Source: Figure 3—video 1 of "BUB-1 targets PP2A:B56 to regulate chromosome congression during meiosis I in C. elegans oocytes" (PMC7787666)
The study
The authors film the first meiotic division in fertilised oocytes dissected from C. elegans worms, and test where PP2A and its regulatory B56 subunits (PPTR-1 and PPTR-2) are found, what brings them there and what they do.

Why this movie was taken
It compares PPTR-1 in an untreated oocyte and in one depleted of the kinase BUB-1 by RNAi. Top row: wild type; bottom row: bub-1(RNAi). Left column: PPTR-1::GFP (grey; green in the merge), the tagged B56 subunit. Middle column: mCherry::histone (grey; magenta in the merge), marking chromosomes. Right column: merge. Both rows carry the same printed intensity scaling; the GFP images are labelled despeckled. Spinning-disk confocal, shown as maximum-intensity projections. The printed clock is in seconds relative to metaphase I (time 0) and runs from -80 to 320 s. Scale bar 10 µm. The two oocytes differ in shape and orientation.

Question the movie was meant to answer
Where is PPTR-1 during meiosis I, how does its signal change over time, and does this differ when BUB-1 is depleted?

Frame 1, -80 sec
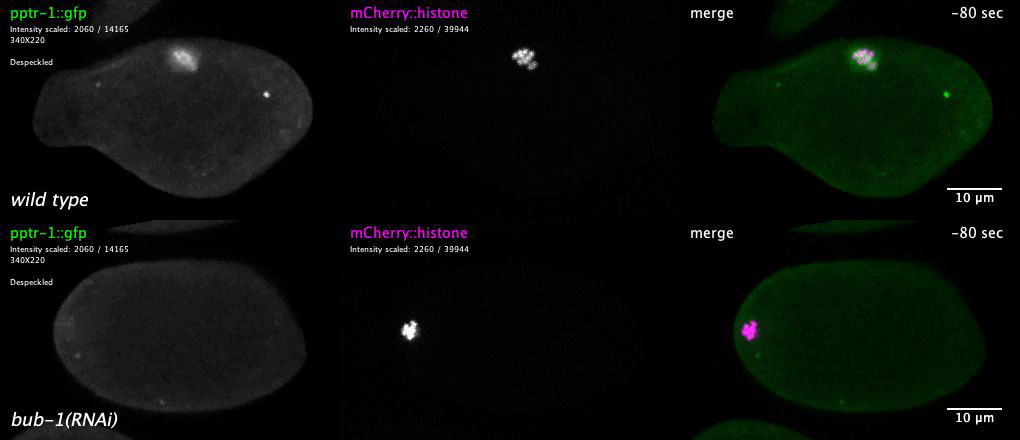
The fertilised oocyte is preparing to separate its homologous chromosomes in meiosis I, and in the untreated cell PPTR-1 is already concentrated where that will happen. C. elegans oocytes build this spindle without centrosomes, close to the cortex, so that half the homologues can be discarded in a polar body. The six bivalents are holocentric: from other work, cup-shaped kinetochores cover each half, and a ring of proteins including Aurora B surrounds the middle. Kinases and phosphatases must be balanced there for chromosomes to align and then part. PP2A gets its address from its B56 subunit, which typically docks on short LxxIxE motifs in partner proteins. BUB-1, a kinetochore and ring kinase, is a candidate partner, and its depletion tests whether it brings PPTR-1 in.

At 80 s before metaphase, the wild-type histone signal resolves into several bodies clustered beneath the cortex. PPTR-1 is enriched over them, about four-fold above cytoplasm at the same depth, and in a weaker halo, probably the forming spindle. In the bub-1(RNAi) oocyte the chromosomes sit near one end of the cell in a tight cluster, with only a faint, diffuse PPTR-1 patch over them, about 1.5 times the nearby cytoplasm. Most recruitment has therefore failed while cytoplasmic PPTR-1 is still present, which argues against general loss of the protein. The faint patch could reflect leftover BUB-1 or a BUB-1-independent spindle pool. The sparse cytoplasmic puncta are of unknown identity.

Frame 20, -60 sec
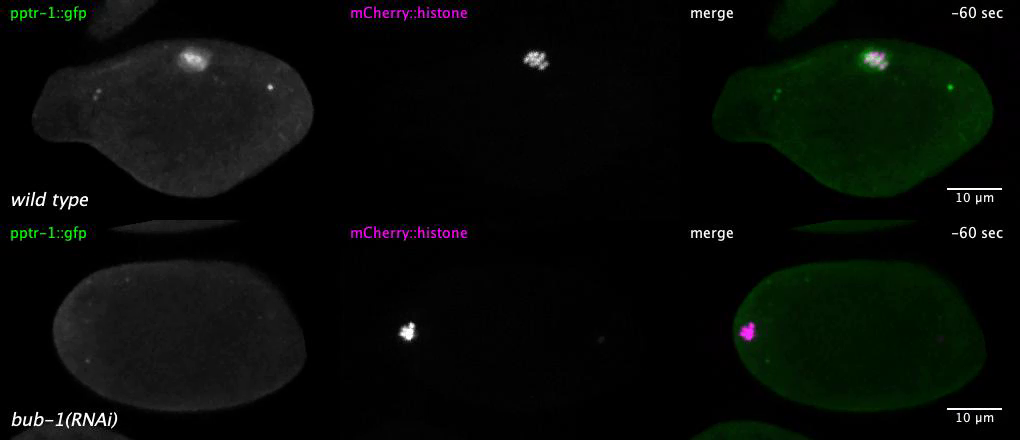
The wild-type oocyte is gathering its bivalents into one group: the chromosome that lay slightly apart at -80 s has drawn closer to the cluster but still protrudes from it, so congression is under way and not finished. In C. elegans oocytes, other work shows bivalents running along the sides of microtubule bundles, with ring-complex motors helping to move them. PPTR-1 stays concentrated over the chromosomes as an oblique streak, still tilted about 25° to the cortex compared with about 35° at -80 s, with its weaker halo around it. The levelling could be the straggling bivalent moving in, the whole spindle turning, or both. PP2A-B56 could be tempering kinase activity at this step, but localisation alone does not show that.

In the bub-1(RNAi) oocyte the chromosomes remain tightly bunched and PPTR-1 keeps only its faint, diffuse patch over them without building up, which makes a brief delay in recruitment a little less likely. A faint histone spot appears toward the opposite end of this cell. It is probably the sperm chromatin, which usually lies far from the meiotic spindle, taking up maternal histone or entering the imaged volume.

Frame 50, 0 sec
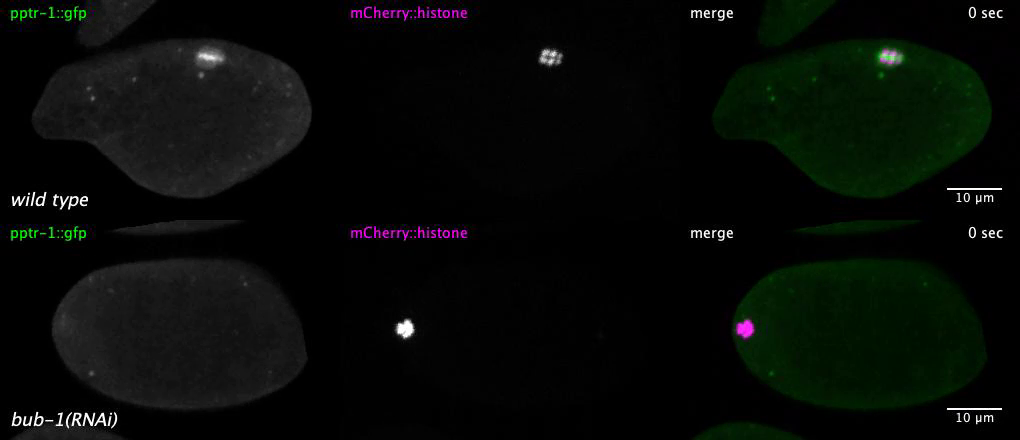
The wild-type oocyte has reached metaphase I, with its bivalents aligned and PPTR-1 focused between the homologues due to separate. Histone lobes sort gradually into two facing rows, about 1.3 µm apart, and by 0 s PPTR-1 forms a sharp band between them, with a weaker halo remaining. The band fits the mid-bivalent rings seen side-on, where Aurora B and, from other work, BUB-1 reside. Alignment alone would draw separate rings into a line, and the total PPTR-1 around the chromosomes does not rise as the band sharpens, so this is redistribution more than new recruitment. Since -60 s the band has levelled from a clear tilt to lie roughly parallel to the nearby cortex, probably as the last bivalent joins and the spindle turns, so the division axis already points toward the cortex where a polar body could form.

In the bub-1(RNAi) oocyte, the chromosomes form a compact mass without two clear rows. PPTR-1 shows no band there, only the same faint patch, now slightly weaker. Failure through metaphase argues further against a short delay and supports recruitment that depends largely on BUB-1, directly or through another ring or kinetochore protein. The unresolved rows could reflect poor alignment or an oblique view of the spindle.

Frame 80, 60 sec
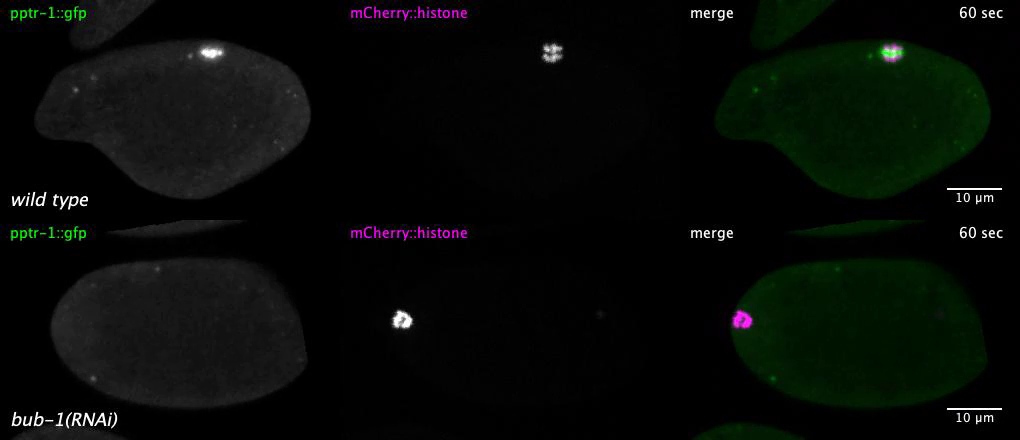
The wild-type oocyte is entering anaphase I: its homologues begin to part while PPTR-1 stays between them. The gap between the two histone rows widens from about 1.3 to 1.65 µm, mostly after 40 s, as expected once separase cleaves the cohesin joining homologues. PPTR-1 thickens and brightens into a compact, beaded bar in that gap, while the halo shrinks. Its local total stays about level, although the brightest parts reach the display limit, so the bar probably forms by gathering PPTR-1 from the halo and shortening, without a large new supply from the cytoplasm. In other work, BUB-1 stays in the stretched ring domains between separating homologues and peaks in early anaphase (PMC6679583), so PPTR-1 is probably retained with it. The chromosomes also shift about 1 µm toward the cortex, where the polar body should form.

In the bub-1(RNAi) oocyte, a small hollow opens inside the compact mass from about 20 s and widens by 60 s, dividing a part facing the cortex from a part facing the interior while both ends stay joined. This could be homologues beginning to part incompletely, or a ring of bivalents seen end-on. PPTR-1 does not fill the hollow, and the faint patch over the chromatin continues to fade.

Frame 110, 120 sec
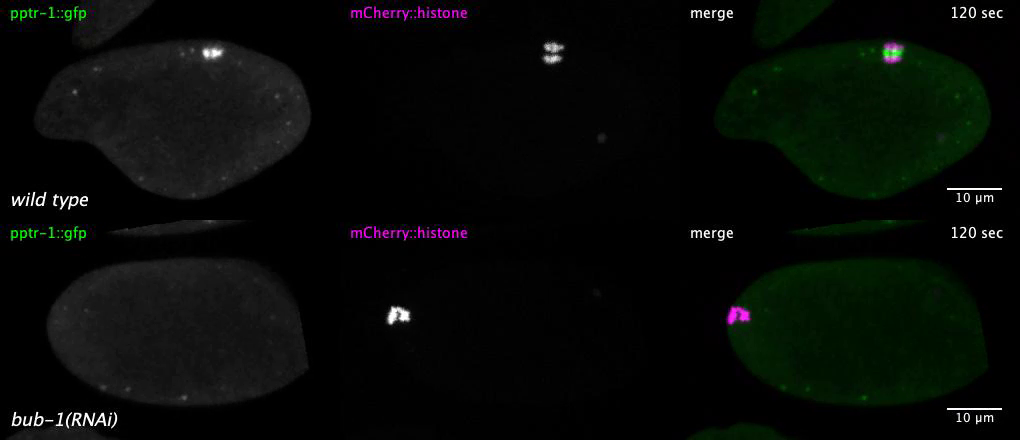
The wild-type oocyte is progressing through anaphase I, and PPTR-1 remains between the separating homologues instead of following them. The two histone rows become flatter and move apart to about 2 µm, with the outer row close to the cortex. PPTR-1 fills the gap as a shorter bar with two bright lobes. In other work, microtubules assembling between the chromosomes push them apart at this stage, and ring proteins are left in that region. PPTR-1 probably sits with this material, where PP2A could oppose Aurora B or other kinases, though its location alone does not show this.

In the bub-1(RNAi) oocyte, the hollow in the chromatin opens on one side, leaving an arch with one limb against the cortex and the other toward the interior, still joined at one end. The chromatin is therefore probably parting along an axis lying across the view, with some chromosomes lagging or linked, and an end-on ring is less likely. Other work finds lagging chromosomes in most BUB-1-depleted oocytes (PMC6679583). PPTR-1 does not gather between the limbs and its faint patch has nearly faded, so BUB-1 loss also prevents its anaphase accumulation.

A faint distant histone spot, probably sperm chromatin, now appears in the wild type too, so it is not specific to BUB-1 depletion.

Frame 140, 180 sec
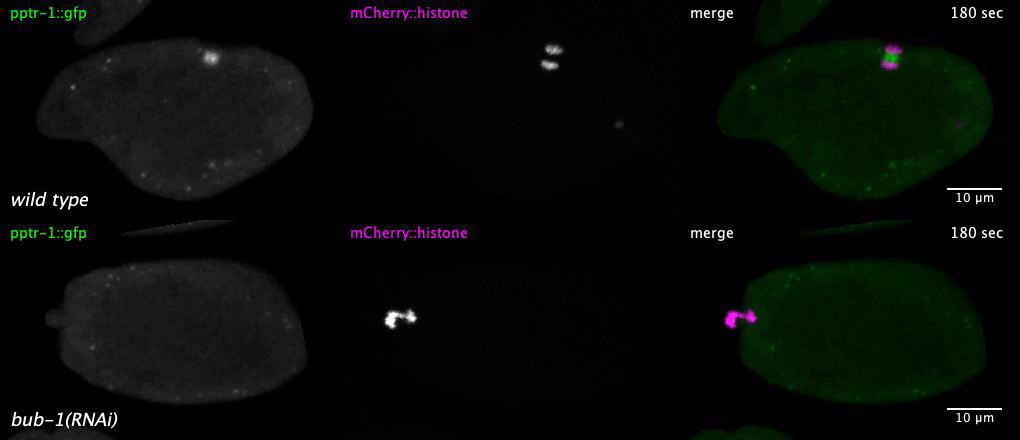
The wild-type oocyte makes its fastest homologue separation while PPTR-1 begins to leave the space between the sets. The two flat histone rows go from about 2 to 2.8 µm apart, about half of that between 160 and 180 s, and the inner row slips slightly sideways. PPTR-1's two lobes draw together into one rounder, dimmer spot, with little change to 140 s and then a loss of about 40% by 180 s. The drawing together probably reflects compaction of the central spindle, and the dimming suggests PPTR-1 is being released or its docking partners removed. In other work, BUB-1 becomes diffuse and leaves the spindle in late anaphase, being absent by about 3.5 µm of separation (PMC6679583). The cortex over the spindle also dips inward by nearly 1 µm, probably the first furrowing of polar body cytokinesis.

In the bub-1(RNAi) oocyte, the cortex bulges by 140 s and enlarges into a bud containing much of the chromatin. A thinning histone strand joins it to an inner mass, so segregation is attempted but incomplete, probably with lagging or still-linked chromosomes. Faint cytoplasmic PPTR-1 enters the bud, and the weak patch seen earlier over the chromatin has gone, with none concentrated along the strand. Cortical extrusion can therefore start without visible PPTR-1 focusing.

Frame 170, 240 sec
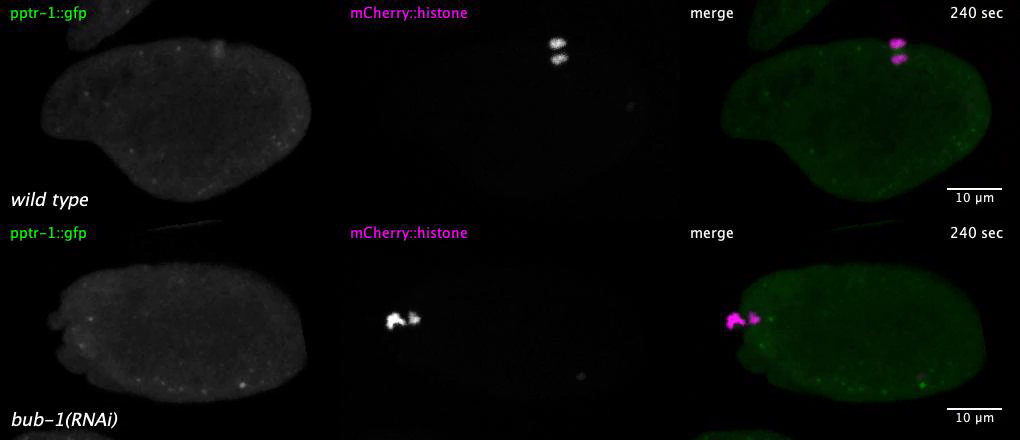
The wild-type oocyte now removes nearly all PPTR-1 from between its homologues, late in anaphase I. The spot fades steadily through 200 and 220 s, leaving only a diffuse trace between the sets near the cortex at 240 s. Cytoplasmic PPTR-1 stays roughly constant, so local release is likelier than photobleaching or general protein loss. Probably its docking sites are lost as BUB-1 and other ring proteins leave, though BUB-1 is not imaged. The histone sets become rounder but hardly move further apart. Both shift about 1 µm outward as the dipped cortex above them rises into a small bulge, bringing the outer set into the forming polar body.

In the bub-1(RNAi) oocyte, most chromatin stays in the bud and the strand to the dimmer inner mass fades until only a faint bridge is left, without clear proof of separation. The cortex beside the bud throws out further lobes, while the wild-type oocyte shows only shallow indentations. Normal oocytes also make shallow ingressions during polar body extrusion, and knocking down BUB-1 makes them deeper and more numerous (PMC10569601), so these lobes probably reflect poorly restrained actomyosin contraction. PPTR-1 remains unenriched on the chromatin. The probable sperm chromatin is visible again at the far end.

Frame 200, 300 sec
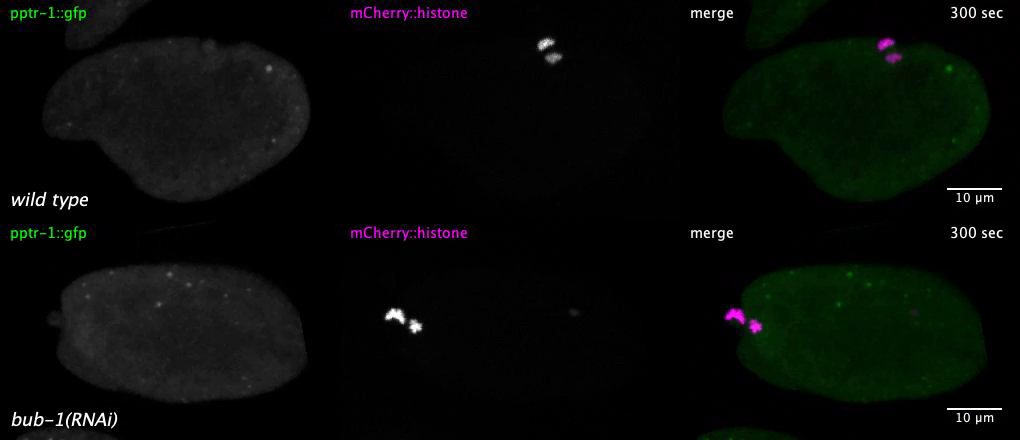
The wild-type oocyte is completing anaphase I and shaping its first polar body, with PPTR-1 no longer concentrated between the homologues. The diffuse trace gives way to a small round bud around the outer histone set, and its faint PPTR-1 resembles cytoplasmic protein. The sets stay about 3 µm apart but shift along the cortex and tilt, probably as the actomyosin ring remodels around the spindle.

In the bub-1(RNAi) oocyte, the inner and outer chromatin become distinct masses by 260–280 s, about 4 µm apart, although a thin link could remain. The extra lobes retract, leaving one bud around the outer mass. Such a transient burst matches the ingressions of BUB-1-depleted oocytes in other work, which peak in late anaphase and then decline rapidly (PMC10569601). Chromosomes can therefore largely separate, however accurately, without visible PPTR-1 focusing between them.

The probable sperm chromatin drifts steadily, about 12 µm in 60 s, while the PPTR-1 puncta rearrange. This suggests cytoplasmic streaming, which other work attributes to kinesin-1 and microtubules (PMC11288632).

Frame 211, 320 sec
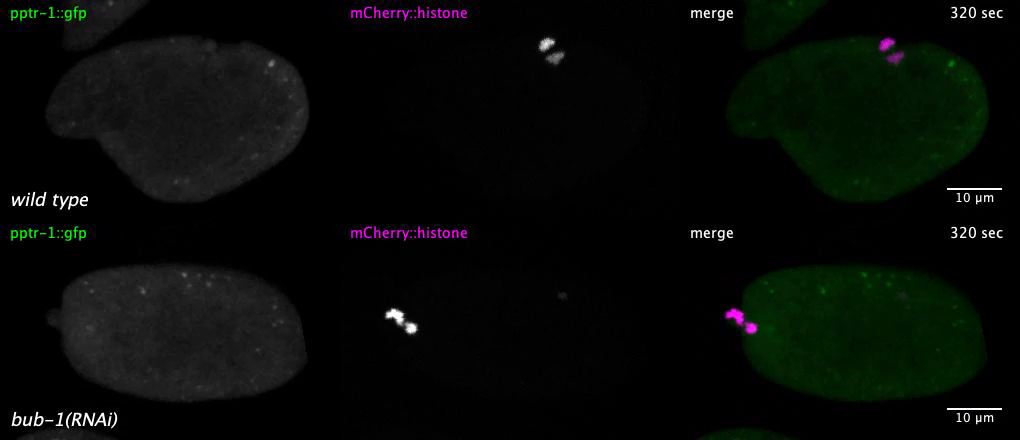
The wild-type oocyte ends meiosis I with its outer homologues in the small polar body bud and its inner set just beneath the cortex. The sets stay about 3 µm apart and PPTR-1 does not return, so its loss is sustained over this window. Neither completed abscission nor assembly of the meiosis II spindle can be seen.

In the bub-1(RNAi) oocyte, the inner chromatin rounds up and the gap to the chromatin in the bud closes by about 0.5 µm, until the two nearly touch. A persisting chromatin link could be recoiling, or the closing cortex could be pushing or tilting the masses, so complete separation is not secure. PPTR-1 forms only a faint diffuse patch on the interior side of the inner mass, with no focus on or between the chromosomes.

Across the movie, PPTR-1's strong concentration on the bivalents and its focusing between homologues in metaphase and anaphase depend on BUB-1, but direct binding is not shown. Only a faint early patch remains without it. Whether the later release also needs BUB-1 cannot be judged, because PPTR-1 never built up in the depleted oocyte. The probable sperm chromatin in that oocyte keeps drifting, consistent with streaming.

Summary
C. elegans oocytes divide their homologues on an acentrosomal spindle beneath the cortex, discarding one set in a polar body. PP2A is positioned by B56 subunits such as PPTR-1. In the wild-type oocyte, PPTR-1 covers the gathering bivalents with a weaker spindle halo at -80 s, then forms a sharp band between the facing histone rows at metaphase (0 s), probably the mid-bivalent rings. The band levels from a tilt to lie parallel to the cortex on the way. As homologues part from about 40–60 s, PPTR-1 stays between them and condenses into a compact bar, two-lobed by 120 s, without a clear rise in its total. It falls by about 40% between 120 and 180 s, during the fastest separation, and is nearly gone by 240 s. The cytoplasmic signal persists through this loss, so local release is likely. A polar body bud surrounds the outer set by 300 s.

In the bub-1(RNAi) oocyte, PPTR-1 is mostly cytoplasmic. A faint diffuse patch lies over the chromosomes early, about 1.5 times nearby cytoplasm against about four-fold in wild type, and fades by 140 s without forming a band. The chromatin opens a gap from about 20 s, becomes two limbs joined at one end by 120 s and enters a bud from about 140 s, with a connecting strand. Inner and outer masses are distinct by 260–280 s but nearly touch at 320 s.

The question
PPTR-1 localises to the meiosis I chromosomes and weakly to the probable spindle (-80 s), focuses between homologues (0 s), is most concentrated there in early anaphase (60–120 s) and leaves by 240 s. With BUB-1 depleted, the strong enrichment and the focusing are absent at all of these times, although cytoplasmic PPTR-1 and a faint early patch remain. The movie answers location and timing clearly, and shows the difference clearly for this pair of oocytes. It only partly answers why: direct binding to BUB-1, indirect recruitment and altered chromosome structure are not distinguished, and the faint patch could be leftover BUB-1 or a BUB-1-independent pool. Whether release depends on BUB-1 is untested, because PPTR-1 never accumulated in the depleted oocyte. PP2A activity and the other subunit, PPTR-2, are not shown.

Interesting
1. Wild-type PPTR-1 begins to leave at 140–180 s, while homologues part fastest, and goes on fading to 240 s after they have almost stopped. Its loss could mark central spindle remodelling or loss of its docking partner; in other work BUB-1 also leaves the spindle in late anaphase (PMC6679583). The timing is clear, the cause uncertain. Co-imaging BUB-1, Aurora B and tubulin, or blocking BUB-1 removal, would test this.

2. The bub-1(RNAi) bud appears to receive more chromatin than stays inside (240 s), joined earlier by a strand. Linked or lagging homologues are likely, as lagging is common in other BUB-1-depleted oocytes (PMC6679583). Unequal segregation is less certain: the outer set also looks brighter than the inner one in the late wild type, so depth or focus biases the comparison, and the bright histone display clips. Counting labelled chromosomes in three dimensions, in many oocytes, would test it.

3. Small PPTR-1 puncta rearrange in both oocytes. They become more numerous later in the bub-1(RNAi) oocyte but not clearly in the wild type. They could be vesicles, condensates or aggregates, carried by streaming. Their presence is fairly secure, their identity unknown, and despeckling or a change of focus may alter counts. Organelle markers, untagged controls, more oocytes and kinesin-1 depletion would help.

